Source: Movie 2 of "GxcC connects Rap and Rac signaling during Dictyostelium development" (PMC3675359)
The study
The authors ask whether and how the small G-protein RapA is linked to Rac signalling in the social amoeba Dictyostelium discoideum, using live imaging, protein pull-downs and gene deletion.

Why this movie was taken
It shows AX3 cells carrying constitutively active Rap (G12V mutation) under a folate-responsive promoter, induced with 1 mM folate for 24 h. A companion movie shows AX3 cells without it. Cells were starved for 4 h, pulsed with cAMP every 6 min for 2 h, then put in a glass-bottom dish under a thin layer of 0.4% agarose; they are not in a cAMP gradient. Green is CRIB-GFP, a probe that binds active Rac, imaged by TIRF, so only signal close to the glass is seen. Dark blue is brightfield. Single panel. The companion movie is stated as 1 frame per 2 s and 83 x 83 µm; this one probably matches, but its caption does not say so. About every second file frame is a repeat. No clock or scale bar in the frames.

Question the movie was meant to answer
Where is active Rac at the base of these cells, and how do its distribution and the cells' shape and movement behave over time?

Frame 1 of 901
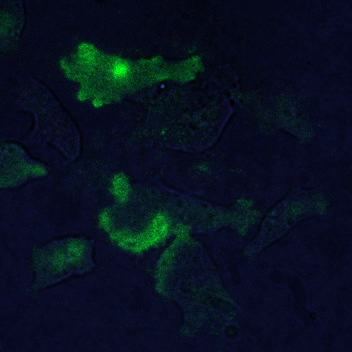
These are Dictyostelium amoebae made responsive to cAMP by starvation and pulsing, now flattened under agarose with no gradient to steer them. In such cells, active Rac at the membrane works through effectors such as the SCAR/WAVE complex to drive Arp2/3-based actin assembly, usually in a patch that becomes the leading edge. Rap normally switches on briefly at the front, where it promotes substrate adhesion and restrains myosin II. The G12V form stays GTP-bound, so the experiment asks whether persistent, unlocalised Rap activity also alters where and when Rac is active.

Active Rac is already unevenly distributed. In the central cell, CRIB-GFP forms a broad crescent along one margin plus separate patches on nearby lobes, while the elongated body stays dim, so several edge regions are active at once. The cell touching it has a weaker band along one side. The brightest cell carries probe across its whole base, with a central focus and several knobby projections; high expression and cytosolic probe within the TIRF layer could explain much of that even signal. Other cells are faint, probably reflecting differences in probe expression or basal contact, so patterns within a cell are safer to compare than brightness between cells. One frame cannot show whether these zones are protruding.

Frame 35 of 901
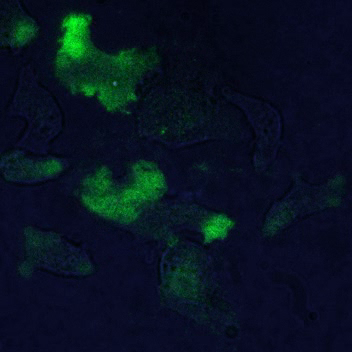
The cells keep replacing their Rac-active zones, and several zones can coexist in one cell. In the central cell, the crescent fades within the first third of the interval and its margin draws in, while the patch on the upper lobe spreads until it spans that end and pushes outward as two lobes. CRIB-GFP also brightens briefly where this cell meets its neighbour, then fades. Late on, a compact patch ignites at the opposite, narrow end after that end has shortened, leaving active Rac at both poles.

The brightest cell's central focus vanishes early and other patches come and go; one persists at its upper lobe as that lobe extends, while the far end, after a brief re-extension, retracts. Whole-cell expression cannot explain these local changes, though basal contact may contribute. Probably local positive feedback builds each patch and inhibition ends it. Persistent Rap-GTP might favour coexisting patches, but this needs the control. The faint left-edge cell shows a simpler pattern, one patch at its advancing tip.

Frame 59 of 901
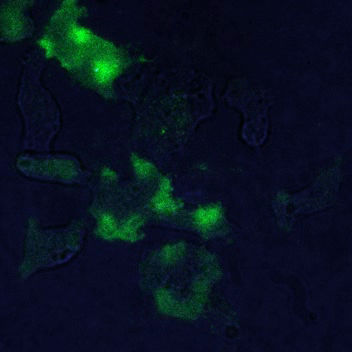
The Rac-active zones now behave like travelling waves on the basal membrane. In the cell below the central one, a central CRIB-GFP patch hollows into a ring, then moves outward to a broad marginal crescent plus a smaller patch opposite, as the cell's basal contact widens and rounds up. Probably active Rac spreads by local feedback and leaves a temporarily inhibited membrane behind, as in basal actin waves known from other Dictyostelium work. The central cell's broad domain also clears from its middle and splits into edge patches, and its lower margin bulges outward where one arrives. Its opposite-pole patch persists, but that end draws in slightly, so active Rac does not guarantee net advance.

The brightest cell shifts away from its lower end, whose narrow tip brightens, then dims and withdraws. A focus then appears inside the body; thus not every patch marks a leading edge. The left-edge cell advances, then slows as its tip patch diffuses along the body.

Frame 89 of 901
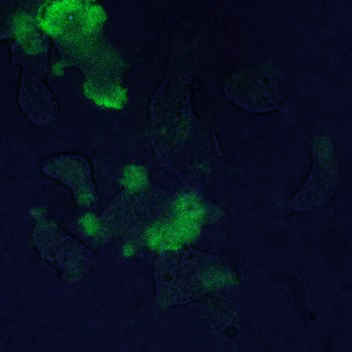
Active Rac is consolidating in some cells without settling into one front. In the central cell, the patch at the narrow end fades while the neighbouring domain enlarges; this probably reflects inward spread and merging, though loss at the pole with separate growth nearby would look similar. One lower patch then joins this domain, which pushes its margin toward the cell below. Small active lobes persist elsewhere on the cell, yet the upper one barely advances, so separate sites are still not suppressed.

The cell below loses its crescent and draws in that margin before a new patch forms on one side, where the edge extends to a point. In the brightest cell the internal foci fade, then both ends brighten. The upper zone spreads and hollows, supporting wave-like propagation, while the previously withdrawing lower end extends again, so the cell now has competing fronts. The left-edge cell turns: it sends out a narrow process toward the central cell, whose tip becomes CRIB-GFP-rich after extension begins, while its old rear draws in.

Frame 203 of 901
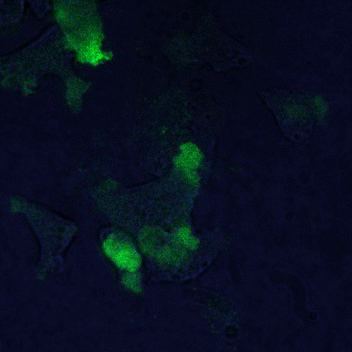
The central cell reverses which end is Rac-active, then sends the activity back through its body. The domain facing the cell below thins to a margin band and largely disappears, while the upper lobe's patch expands across that end. It hollows into a U, and the other side of the cell narrows. The inner limb of the U then sweeps back across the base, leaving dim membrane behind, before breaking into separate patches. One ends on a newly extended lobe, strengthening the case for a travelling excitable wave with a refractory wake. Persistent Rap-GTP clearly permits large-scale clearing, though this cannot show whether it promotes the waves.

The left-edge cell meets this end of the central cell and overlaps it. Its outline and vacuoles can still be followed within the U, so the U's outer limb probably includes the left-edge cell's own active Rac. It then slides out beside the cell below as a compact, rounded body with CRIB-GFP concentrated at one end.

The cell below shows weaker patches and an arc before rounding out. The brightest cell's lower end dims and withdraws, then reignites as it extends slightly, so retraction does not permanently commit an end to being the rear.

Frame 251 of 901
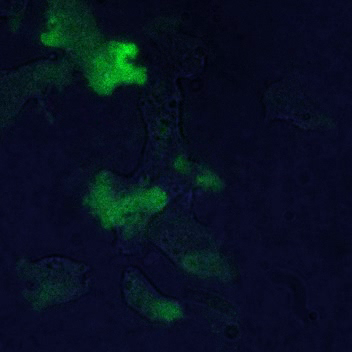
The central cell now shifts its activity from one side to the other. The small patch on its outer lobe enlarges steadily into a broad domain that spreads inward along the body, while the patch on the opposite lobe narrows to an edge band, drifts outward and breaks into weaker pieces. Probably the two fronts compete for limited activators or through tension, though both remain visible, so suppression is slow or incomplete.

The cell below repeats the wave pattern: its central patch hollows into an arc that fades, and a new patch appears at the far end as the cell elongates that way.

The left-edge cell, compact since it slid out from the central cell, dims as it spreads, then crawls away with CRIB-GFP at its leading tip. Its earlier brightness may partly have been compact basal contact.

The brightest cell's lower end, which had withdrawn earlier, now advances persistently and splits into several active lobes, while a separate patch forms on its flank. Sustained advance therefore does not require a single, exclusive Rac zone.

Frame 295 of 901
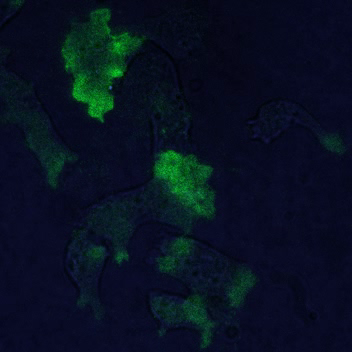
The central cell reverses polarity again, by splitting one Rac-active domain rather than by one front outlasting another. The domain on its outer lobe clears from within and separates. One part moves across the base, forming a band and then a broad, ragged front on the opposite side; the other follows a descending process and dwindles to its tip, while the vacated lobe thins. The small opposite-side patch persists until the large front reaches it, so travelling excitation now explains the earlier switch better than direct competition.

The brightest cell gathers its lobes' activity into a band across its front and advances as its rear draws in. Probably front assembly and rear contraction are briefly coordinated, yet CRIB-GFP then breaks up around much of the margin and a lobe pushes out at the former rear.

The cell below also disperses its single patch, then shows activity at opposite ends. Fainter cells can keep simpler polarity: the far-right one stretches behind one active tip, though nothing here reports how much active Rap each cell makes.

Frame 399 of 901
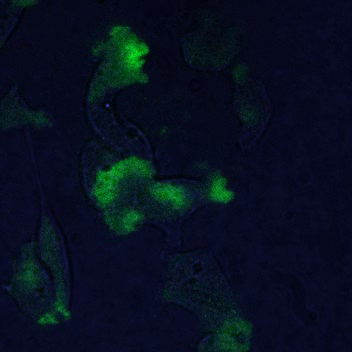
The central cell runs the travelling-wave cycle again, now ending with several fronts pulling on one body. Its broad front hollows into a marginal arc over cleared membrane, then breaks into knobs at the cell's corners as a new patch ignites at the former rear. Activity then gathers along the lower margin and spreads out. By the end, one domain has hollowed into a C at one end, another sits mid-base, and a third caps a lobe extending the opposite way. Probably the wave fragments escape mutual inhibition, stretching the cell without net direction.

A second left-edge cell, which came in beside the brightest cell, is pulled towards breaking in two. Its CRIB-GFP-rich end advances onto another cell while its other end stays behind as a rounded bulb. The middle narrows to a long thread, and the bulb then sends out processes of its own. This resembles cytofission, in which opposing traction tears a large Dictyostelium cell (PMC2645504). Nuclei are not labelled, so a late cell division cannot be excluded.

The brightest cell reverses: its lower lobe extends while CRIB-GFP-rich, but activity then concentrates at the upper end and the lower signal fades. The dim tube below may be its lifted tail or a faint neighbour. The far-right cell loses its active tip, shortens and gains a patch at another end, so its simpler polarity was temporary.

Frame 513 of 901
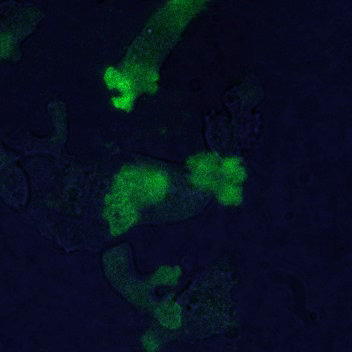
The central cell now shows that losing a front can depend on where excitation persists. Its domains merge into a diagonal band, then split toward opposite margins over a broad, cleared base. One CRIB-GFP-rich knob survives on a tethered lobe, barely advancing, and is lost as the cell pulls away. The opposite patch spreads inward while the far lobe, after nearly dimming, reignites and splays into several lobes. Two strong domains again coexist, consistent with weak long-range inhibition.

The thread joining the two halves of the stretched left-edge cell snaps near the middle of this interval. The upper half crawls off as a separate body and later shows an active tip. The lower half flips its active end, then flips back, and ends hooked with separate active lobes; both halves can therefore still activate Rac.

The brightest cell gathers activity at its upper end and advances, but its rear then sends out two active lobes, stretching the body into a tube. Probably tension between the fronts does not silence either quickly. The dim tube stays behind as this cell shortens, so it was probably a neighbour.

The cell below rounds up, hollows its signal into a ring and clears, repeating the basal wave.

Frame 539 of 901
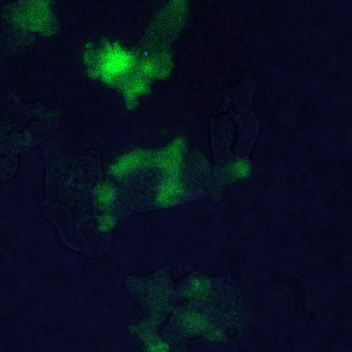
The central cell's two Rac-active domains now meet rather than compete. The domain on its splayed lobes hollows and splits: one half stays with the lobes, while the other moves inward to join the broad domain across the body. They fuse at mid-base into a branched band spanning the cell, and the upper margin pushes out a small spike where they join. In giant Dictyostelium cells, excitable cortical waves die out where they collide (PMC6413885); this band is only seconds old, too young to show whether it will do the same. Behind it the membrane clears: the splayed lobes thin to one active tip, and the opposite domain's lower part shrinks to two knobs.

The brightest cell's marginal patches give way to inner foci, which gather into one intense zone as that side spreads and the tube narrows.

The hooked cell draws in its lobes and CRIB-GFP reappears at its tip, where it overlaps another cell. Beside it, the cell below has stayed dim since its ring cleared, about half a minute if the companion's timing applies, and now ignites two patches. That pause fits a refractory period ending.

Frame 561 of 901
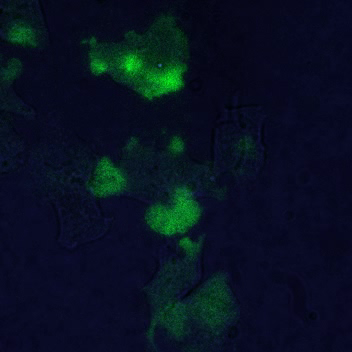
The central cell's fused band breaks up within about 15 s of forming, if the companion's timing applies. Most of it fades, as expected when waves collide, but its lower part separates as a round CRIB-GFP domain, crosses the margin and drives out a large lobe that then notches on its inner side. This is the clearest case here of a basal zone becoming a protrusion, probably through Rac-driven actin assembly at the edge. The upper part thins to the margin and gathers with the adjoining knobs into a second front at one end, leaving dim membrane between them. The opposite tip fades as a patch appears in the faint cell touching it, so that tip may belong partly to the neighbour.

The brightest cell's intense zone splits into a lobe patch, an inner focus and a new front across the body. The lobe shrinks to a narrow remnant as the cell shifts toward that front.

The hooked cell loses its active tip and extends a CRIB-GFP-tipped process toward the central cell, flipping polarity again. The cell below spreads its two new patches until they cover much of its base.

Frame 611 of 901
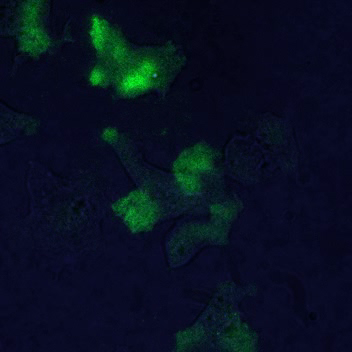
The central cell turns one protrusion into three rival fronts. The large lobe's CRIB-GFP domain divides: one part sweeps to the opposite flank, hollows into a marginal arc and fragments, and its upper piece then broadens again at the margin nearby. The other part stays small on a side lobe, then expands late. Meanwhile the front at the far end enlarges as it advances, but its active zone then shrinks to the tip while the membrane behind narrows into a dim stalk. Probably Rac-driven actin keeps a lobe broad, and its loss, with tension from the other fronts, lets the lobe thin.

The brightest cell's new front and inner focus fade, nearly clearing its base. Its narrow remnant lobe stays active, then widens and extends as another zone ignites mid-base, so a shrunken lobe can recover.

The hooked cell draws in its rear and slides against the central cell. An active tip flares and fades where they touch, although overlap makes its owner uncertain.

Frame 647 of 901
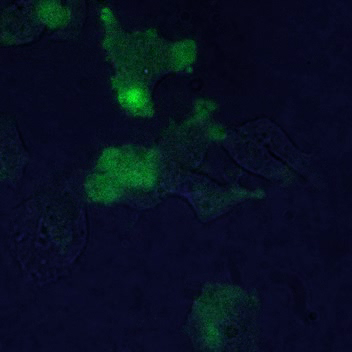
The central cell again turns rival fronts into one broad domain. The stalk's CRIB-GFP tip goes out first, and the stalk then thins and withdraws, which fits loss of Rac-driven support letting it retract. Both remaining domains hollow into C shapes. The nearer one splits, leaving a short-lived remnant at the lower margin, while an arm of the other sweeps inward to join it. They fuse into a broad domain that shifts outward as the upper lobe thins to small active knobs over cleared membrane. The merged zone is only about 10 s old, if the companion's timing applies, so it is not yet a settled front.

The brightest cell's mid-base zone collapses, then three lobes become active. The lower one starts extending with modest signal and brightens as it advances, probably reinforcing Rac feedback; the upper one later shrinks to a narrow tip.

The corner cell runs a clear wave cycle: its patch expands, opens into a marginal arc, fragments and dims before a new patch ignites. The hooked cell straightens behind a slender active tip.

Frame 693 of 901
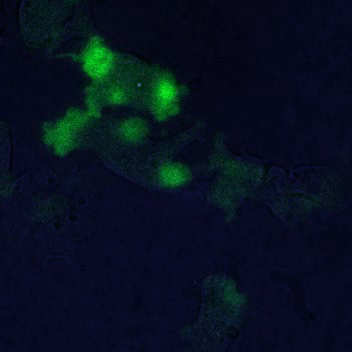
The central cell's merged zone lasts no longer than the earlier fused band, about 15 s if the companion's timing applies, so merging again builds no lasting front. Its domain clears from within and splits into an arc along the outer margin and a compact patch on the lower side. The arc gathers at one end and then divides into an extending lobe and an inner focus, while the lower patch dims, rekindles and grows. The old upper lobe loses its CRIB-GFP knobs and thins to a dim tail, again consistent with lost actin support allowing retraction.

The corner cell gives the clearest basal wave so far: its patch expands, opens into a ring, shrinks to a marginal arc and goes dark, as expected if spreading activation leaves refractory membrane.

The brightest cell's lower lobe also becomes ring-like and pushes to the central cell, but then withdraws. The cell broadens and reignites at opposite sides, leaving a thin tether, probably a retraction fibre, at one end.

The hooked cell loses its active tip, spreads and separates from the central cell, another temporary polarity.

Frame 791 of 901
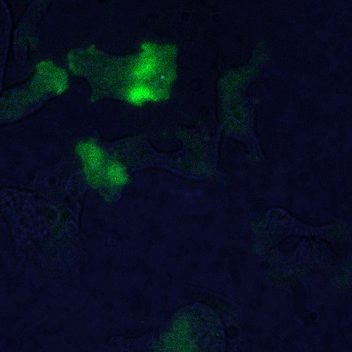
The central cell nearly empties its base of active Rac, rebuilds one strong front, then starts to be pulled in two. Its three CRIB-GFP zones fade early and together. The extending lobe collapses to a small active knob on a narrowing tether, which is lost as the body draws in. Dim probe still outlines the base, so detachment alone does not explain the loss; more likely inhibition or exhausted activator outlasted all the zones. A faint patch then appears on that same side, compacts and spreads into a broad, two-centred lobe, so a lost front does not exclude its side from reactivation.

The opposite end meanwhile draws out the other way with only weak CRIB-GFP patches, and the body between narrows to a neck. A vacuole lies in the neck and dim probe is continuous through it, so this is one cell being stretched rather than two in contact.

The brightest cell never goes quiet: its zones break into foci and edge knobs, including a short-lived ring. Late on, activity gathers at its formerly narrow end, which widens into a blunt front. The bottom cell's broad signal clears as it rounds, then reignites after a pause, as expected for a refractory period. The hooked cell straightens and extends an end that was briefly active.

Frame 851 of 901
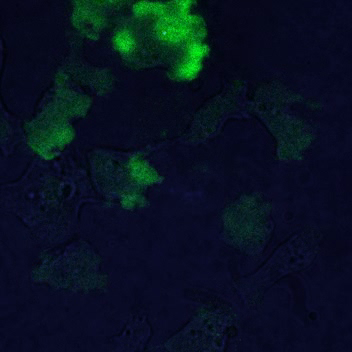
The central cell is drawn out into two halves. Its neck thins to a long thread as the dim, weakly Rac-active half moves off and the CRIB-GFP-rich half stays behind. Opposing traction probably does the pulling; in large, multinucleate Dictyostelium cells, competing fronts are known to tear one cell apart (PMC2645504).

The near half settles its two Rac centres unequally and so reverses its front. The upper domain grows and rounds, thins to a marginal arc and goes dark, while the smaller lower patch survives, brightens, briefly frays, then spreads into a front with a second patch beside it as the vacated end draws in. Probably the upper zone burned out by spreading until inhibition caught up; size did not predict which front won.

The bottom cell repeats the basal wave: its patch expands, opens into a ring, splits into arcs, leaves one compact patch and dims.

The brightest cell rounds up and shifts away from the central cell, then pushes out a side lobe. CRIB-GFP later concentrates along that lobe's rim, and another focus lights opposite, restoring rival zones across dim membrane. The left-edge cell loses its forward tip, spreads, and turns behind a new broad front.

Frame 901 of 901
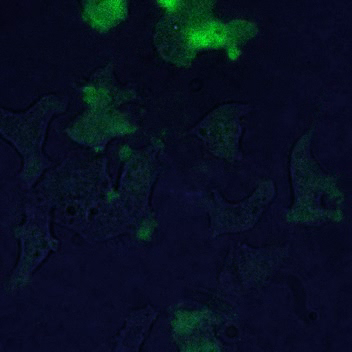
The central cell's newly won front burns out in turn. Its upper CRIB-GFP domain first enlarges, then clears from within into an arch whose arms separate and fade; the lower patch pushes out a lobe and breaks up slightly later. Three small knobs remain at the corners of a lengthened, dim body, probably sites where activation outlasted the inhibition behind the wave. The thread to its other half parts during this interval, and that half ends as a separate, dim body trailing a short tail.

The left-edge cell reverses: activity at its lower end thins to a margin arc and disappears, while side processes appear and one becomes an active, two-lobed front against a faint neighbour. The brightest cell clears much of its base, then rebuilds activity on one flank and extends a lobe there. The far-right cell splits its front into two active lobes that curve around a gap as its opposite end thins and shortens. The bottom cell reignites.

To the end, then, Rac activation remains local and excitable but rarely settles on one lasting front, and rival ends can pull hard enough to part a cell. Persistent Rap-GTP could weaken front selection, though only comparison with control cells can test that.

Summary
In *Dictyostelium*, active Rac is known to drive Arp2/3-based actin assembly, and Rap-GTP normally marks the front. Here, with Rap locked in its GTP-bound form, CRIB-GFP shows active Rac forming, spreading and going out repeatedly at the cell base. If the companion's 2 s interval applies, the movie lasts about 15 min.

The central cell begins with a crescent plus separate patches. By frame 203 (about 3.5 min) activity has switched ends and swept back across the base. At frame 513 (8.5 min) two large domains coexist. They fuse near 530, break up within about 15 s and drive out a lobe, then merge again near 640, just as briefly. The base nearly empties around 735 and rebuilds one front. The cell is then drawn into two halves on a thread (770–850), which parts before the end. A left-edge cell is pulled apart in the same way (305–460).

Patches often hollow into rings or arcs, probably because local feedback spreads activation and delayed inhibition follows. Lobes often extend with active Rac and thin when it fades, so cells stretch, split and reverse without lasting direction.

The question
The movie answers the descriptive question clearly. Active Rac lies in discrete, changing domains, both at margins and within the base, often several per cell (frames 1, 203, 513). Domains spread, hollow, split, merge and vanish (539–561, 647–791). Cells are lobed or stretched between rival fronts, and frequently reverse. Some advance persistently for a while (203–295), and faint cells can hold one active tip temporarily.

The companion AX3 movie looks different. Its cells are narrow, usually with one active end that may fork or turn, and no ring-like basal waves were seen in frames sampled through it. In well-labelled cells, two or more Rac domains appeared in about 16% of cell outlines there and 74% here. Basal footprints were also larger here (median about 360 versus 120 µm², if the scale matches), though touching cells sometimes counted as one. This supports a link from Rap to Rac patterning, but rests on one movie of each kind with few cells. A larger base may itself allow more domains, so a direct effect on Rac is not separated from spreading or adhesion. Rap-GTP does not lock Rac on everywhere.

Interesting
1. Basal domains opened into rings or arcs, went dark, then reignited (corner cell, 611–687; bottom cell dim about 495–527 between two bursts). This suggests an excitable Rac network with a refractory period of roughly half a minute. I am fairly confident of the pattern, less of the mechanism. In other work Rap belongs to the excitable network upstream of Rac (PMC6413885), and active Rac also fills splitting macropinocytic patches in axenic cells (PMC5154761). Imaging CRIB with F-actin, PIP3 and a membrane reference, with and without Rap induction, would separate waves, cups and contact changes.

2. Two domains in the central cell joined twice, and each joined zone lasted only about 15 s (525–543, 637–655). Dictyostelium waves are known to annihilate on collision (PMC6413885). Most of the first band did fade, but one part grew into a lobe. Confidence is moderate, from one cell. Tracking many collisions, or triggering two zones with optogenetic Rac activation, would test this.

3. Two cells were pulled into dumbbells and parted (305–460, 770–880). This resembles cytofission, known where competing fronts tear large multinucleate cells (PMC2645504). One study reported multinucleate cells with active RapA, while another found none (discussed in PMC8370755). Confidence is fairly high for the tearing of the central cell, whose cytoplasm was continuous through the neck, but low for the cause. Labelling nuclei and myosin II with and without Rap induction would test it.

